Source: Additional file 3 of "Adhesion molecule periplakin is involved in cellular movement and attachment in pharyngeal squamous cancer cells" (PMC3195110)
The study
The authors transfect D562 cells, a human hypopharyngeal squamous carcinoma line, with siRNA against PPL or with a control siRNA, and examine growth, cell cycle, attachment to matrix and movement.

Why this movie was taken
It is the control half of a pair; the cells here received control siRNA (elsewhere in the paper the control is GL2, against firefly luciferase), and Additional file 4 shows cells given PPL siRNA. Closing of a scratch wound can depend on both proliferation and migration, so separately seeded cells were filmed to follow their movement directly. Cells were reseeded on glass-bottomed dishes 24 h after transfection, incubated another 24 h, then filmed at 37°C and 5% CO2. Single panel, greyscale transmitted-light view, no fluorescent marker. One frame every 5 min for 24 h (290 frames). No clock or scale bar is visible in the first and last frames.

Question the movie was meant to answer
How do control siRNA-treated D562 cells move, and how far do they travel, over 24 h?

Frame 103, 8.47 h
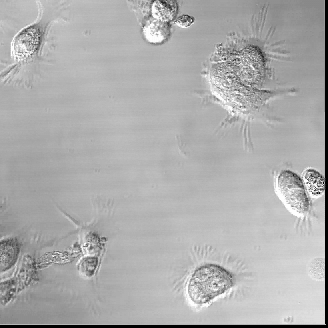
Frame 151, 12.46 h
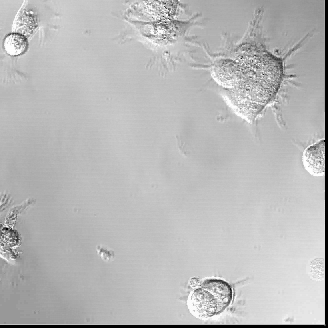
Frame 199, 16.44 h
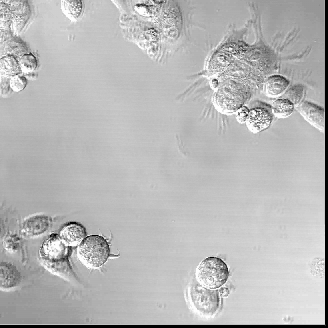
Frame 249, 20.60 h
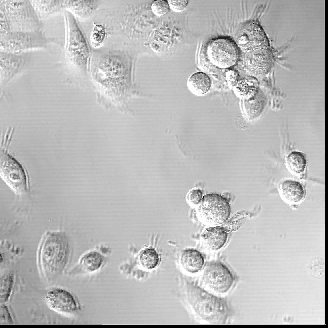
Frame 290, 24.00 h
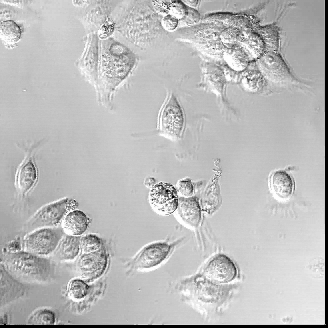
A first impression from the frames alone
A lone carcinoma cell switches into repeated one-sense looping with a period of about 40 minutes. Seen: after about 20.9 h the cell circles in place. The kymograph crosses it as separate streaks near 20.5, 21.4, 22.1, 22.8 and 23.6 h, all sloping the same way; earlier crossings (17.4-20 h) are wider and irregular. My notes counted about four and a half same-sense loops, nearly eight body diameters of path and under half a diameter net. Also seen: a second cell sits beside it at 20.60 h and is gone by 21.18 h, so regular looping starts about when the partner leaves. Established: lateral waves of protrusion or contraction can travel around the edge of some cells. Inference: loss of the neighbour may leave a protrusion that keeps travelling round the edge instead of settling into a front. A local adhesion or tether could also hold the cell on an orbit. It matters for the assay because path speed and net travel separate completely.

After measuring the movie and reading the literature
Lone cancer cell circles behind a rotating protrusion
In the last three hours of the film one isolated throat-cancer cell goes round more than four times in the same direction, about every 44 minutes, with a fringe of thin protrusions sweeping round its edge in step and the cell body turning more slowly the same way.

One control carcinoma cell, the only one here with a long isolated track, spends the last three hours going round in a tight circle. In frames 253-290, 35 of 37 turns have the same sense, the heading winds 4.35 times and the period is 44 min. Path is about six cell diameters and net shift 0.3. The background does not move. Shuffled turns, or blocks of turns from other cells in the movie, almost never wind as far; an assumed strong turn bias would (p 0.09-0.21 at autocorrelation 0.8-0.9). So this cell holds its turning sense in a way that the other tracks do not.

A fringe of fine projections occupies one sector of the edge. It sweeps round 4.2 times in step with the direction of travel, centred slightly ahead, with almost nothing behind. This is what a protrusion that never settles into a fixed front would look like. That it drives the orbit is inference: the two are nearly in phase and there is no actin marker.

The body also turns, more slowly. Two methods give 12-18 degrees per frame against 41 for the orbit; an attached blob agrees by eye. The gain over no rotation is modest and the signal is lost beyond two frames. Most other tracks read near zero, but two short control tracks gave -18, so this part is less secure than the orbit and the fringe.

The first reader's trigger fails. The cell curved clockwise before frame 240; counter-clockwise turning starts at about 241-242, and the other cell arrives only at 247-248 and leaves by 253. A sticky patch keeping the orbit in place remains possible.

It is one event. None of three PPL-siRNA cells showed a rotating fringe, but they hardly move, and other control cells stay alone for too short a time (longest 17 frames). No frequency or treatment effect can be claimed.

The paper reports distance and not looping. Fig. 4C has a coiled knot near the mapped position of this cell, but another pair occupied that spot. Protrusions travelling round the perimeter and rotating motile states are established in other cells and in models. What is left is a clear single case in a squamous carcinoma cell, with a tentative slower turning of the body. For the assay, accumulated track length would count circling as migration.

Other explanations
1. Tether or local adhesion holding the cell on an orbit, about 0.13: net drift is small; no fixed anchor or strand is seen and the fringe sweeps all angles. A sticky patch plus a circulating protrusion is not excluded.
2. Random walk with an unusually persistent turn bias, about 0.07: excluded by shuffles and blocks from other tracks, not excluded if turn autocorrelation is 0.8 or more. It would still leave the rotating fringe and body to explain.
3. Fluid swirling of a loosely attached cell, about 0.04: the fringe locked to the front argues against it; not tested by flow markers.
4. Stage drift or vibration, under 0.01.
5. Fringe as retraction fibres: unlikely, since it is lowest at the back.

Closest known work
Nearest opened: PMC3914813: says protrusions travelling along the cell perimeter have been observed and that spreading cells show lateral waves round their circumference. Left as new: one isolated squamous carcinoma cell whose whole body orbits with a 44-min period while turning more slowly itself.
PMC7850500 (opened): model spiral actin waves of either handedness; asymmetric spirals move the cell; its reference list has Raynaud et al. 2016 on oscillating, rotating and migrating cells (not opened). Theory only.
PMC5705165 (opened): contractile model with rotational states whose radius is comparable to cell size; no protrusion faster than the body.
PMC5436877 (opened): no passage on rotation in its text.
Abstracts only: PMC6050267, PMC12582641 (keratocyte stress-fibre wheel, rolling of the body), PMC7380942, PMC4289068, PMC3305346 (Rho-GTPase, ruffle and shape waves).

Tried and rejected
Partner departure as trigger: turning began before contact. Stage drift: rejected. Repeat in other cells: none found, but the other 8 main-movie single-cell tracks total only 97 frames, the longest 17 frames or about two loop periods, and one or two are this cell earlier. One 2.3-turn hit at 257-272 was a merged, deforming two-cell outline. Fringe analysis elsewhere: 53-64% same sign, R 0.03-0.25; the target itself earlier -1.21 turns, R 0.43; panels partly contaminated by neighbours or the image border. Interior rotation against the reading: 2 of 8 other main tracks, 9 frame pairs each, gave -18 deg/frame with small gain (0.35 v 0.31-0.32), so modest values in short tracks are unreliable; the other 6 gave 0 to 6 and the 6 PPL-siRNA tracks 0 or -6. In a check one short PPL-siRNA track gave -18 at 2 frames and 156 at 3. Interior peaks for the target vanish at 3-5 frames.

